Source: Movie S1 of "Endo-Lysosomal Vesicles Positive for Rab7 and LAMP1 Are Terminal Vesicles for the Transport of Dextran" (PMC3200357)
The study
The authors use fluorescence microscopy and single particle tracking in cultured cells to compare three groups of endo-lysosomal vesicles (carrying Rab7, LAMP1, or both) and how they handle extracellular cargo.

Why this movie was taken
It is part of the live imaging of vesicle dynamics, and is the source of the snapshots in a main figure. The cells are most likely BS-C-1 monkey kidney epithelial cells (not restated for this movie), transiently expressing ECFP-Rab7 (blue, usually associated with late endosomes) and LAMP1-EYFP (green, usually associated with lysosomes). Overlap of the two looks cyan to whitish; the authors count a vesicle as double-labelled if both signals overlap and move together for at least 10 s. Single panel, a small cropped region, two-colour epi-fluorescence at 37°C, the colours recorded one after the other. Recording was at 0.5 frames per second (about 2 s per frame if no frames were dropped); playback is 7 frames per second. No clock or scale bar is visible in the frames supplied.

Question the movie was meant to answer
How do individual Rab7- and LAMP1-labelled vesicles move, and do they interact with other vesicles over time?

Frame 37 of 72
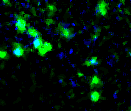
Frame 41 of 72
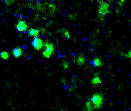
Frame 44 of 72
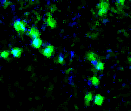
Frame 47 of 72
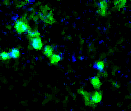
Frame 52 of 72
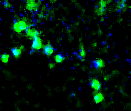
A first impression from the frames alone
A Rab7-poor LAMP1 body seems to become double-labelled after leaving contact with a Rab7-positive vesicle. Seen: the two LAMP1-rich bodies carry little Rab7 in frames 35-41. The inner one shows Rab7 overlap in frames 43-45, weakly in 47, clearly in 49-52, and then variably to 65, well past the authors' 10 s criterion. Known: Rab7 can load from cytosol, or arrive with fused membrane. Inference: this may be a change of class in a single vesicle, either by delayed recruitment or after membrane transfer during the earlier contact. The two lobes compact and reopen in 41-47, so a hidden Rab7-positive vesicle taking the inner place is a real alternative.

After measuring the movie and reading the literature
Rab7 was already there before the vesicle moved
In one event in one movie, a lysosome-like vesicle that seemed to pick up the protein Rab7 after leaving its neighbour most likely carried some already, while a second vesicle touching it had almost none and later left.

The deciding test, following each vesicle through frames 43-46, cannot be run on this movie, and there is one event and no second movie. What follows is limited to that event.

At the free end of a row of vesicles, two LAMP1-rich bodies sit against a bright vesicle carrying both Rab7 and LAMP1. The first reader saw both bodies with little Rab7 in frames 35-41 and the inner one with Rab7 from frame 43 on, which would be one organelle changing class.

The second half holds. The inner body has Rab7 signal above background in 19 of 20 frames from 47 to 66 (mean 122), its equally LAMP1-bright outer partner in 6 of 18 (mean 31).

The first half does not. Fitted separately, the lobes already differ before they leave. The upper lobe exceeds the lower in 8 of 8 frames from 35 to 42 (means 92 and 17), and exceeds the average spill around the bright neighbour in 8 of 8, although single spill places reach 101. Allowing for errors in position and channel offset, the gap stays at 40-80. The stills supplied left out the strongest frames, 36 and 38.

The simplest account is that two different vesicles stayed themselves: they overlapped, reopened, and the Rab7-poor one left. Position before and after, and roughly preserved LAMP1 area, fit this. Identity through the overlap is inferred. I first took the blue position inside the compact body as support; measured against single bodies the shift is at most about 1 px, so it carries little weight.

Some measurements go the other way. Compared with all earlier frames, the inner body is brighter in Rab7 (78 to 122, p=0.008), so a gain on an already positive vesicle is possible. Against that, there is no trend before separation, the signal falls to 84 in frames 61-66, and the step is within what three other vesicles do with no scored event. LAMP1 is clipped, so no ratio can be measured. Mechanism, whether transfer or loading from cytosol, is untested.

The paper's Figure 4A uses this movie. Its arrow at 94 s marks the outer body, with the double-labelled inner body beside it, unmarked. The text calls this a LAMP1-vesicle splitting from a Rab7/LAMP1-vesicle. The nearest other paper opened, PMC8186482, treats contact and kiss-and-run of such organelles as known. The finding is best scored as ordinary parting of two touching vesicles.

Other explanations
1. Rab7 gain on one already weakly positive vesicle, from cytosol or neighbour: about 17%. For: 78 (frames 21-42) to 122 (47-66), p=0.008, overall rho 0.35, p=0.02. Against: no trend before separation; falls to 84 in 61-66; the step is within 1.3-1.6 SD of three reference vesicles. Transfer cannot be told from cytosolic loading.

2. A hidden or arriving Rab7-positive vesicle took the inner place in 43-47: about 8%. For: frames 44-46 unresolved; a small vesicle approaches at (60,60) in frame 44 (blue 92) and (59,59) in 45 (blue 14). Area rises from 56-60 px when compact to 79-88 on reopening, which unmasking of two lobes or a newcomer could both give. Against: area after reopening does not much exceed the 65-82 px before.

3. Exchange of Rab7 between the two lobes while compact: about 3%. Against: the outer body stays Rab7-poor.

4. Channel artefact as the cause of the double label: about 2%. Against: inner and outer bodies both have saturated green but blue of 122 v 31, also without offset correction.

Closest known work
PMC3200357 (opened) is the nearest: the same movie. Same: a LAMP1-vesicle leaves a Rab7/LAMP1-vesicle; 78% of 50 LAMP1-vesicles were initially part of one. Differs: nothing on Rab7 in the body left behind. Left as new: only a frame-by-frame reading that the two touching lobes already differed in Rab7, in one event.

PMC8186482 (passages opened): tethering and pore formation behind kiss-and-run and full fusion of late endosomes and lysosomes, by electron microscopy in HeLa cells. Same: such organelles touch and may part. Differs: no live tracking of Rab7 gain in the passages read.

PMC5379943 (abstract opening only): PLEKHM1 binds Rab7 and Arl8b and clusters these organelles. 

PMC7239660 (abstract opening only): Rab5-to-Rab7 transition, a different one.

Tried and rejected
Conversion from Rab7-negative to double-labelled: rejected, since the upper lobe had blue in 7 of 8 frames 35-42. 
Spill as the whole source: ring mean 3-19, upper lobe higher in 8 of 8 frames; spill may still inflate frames 21-34. 
Lobe-position or offset error: gap persists at 40-80. 
Bleed-through of LAMP1-EYFP into blue: the outer body has saturated green but blue of 31. 
Blue position in the compact body as proof of identity: withdrawn; the shift against single bodies is at most about 1 px. 
Repeated frames: none. 
Bleaching: bright neighbour falls only from 237 to 193. 
Rab7/LAMP1 ratio: given up, green is clipped. 
Positive control: the aperture reads 193-237 on the known double-labelled neighbour and 6 on background.

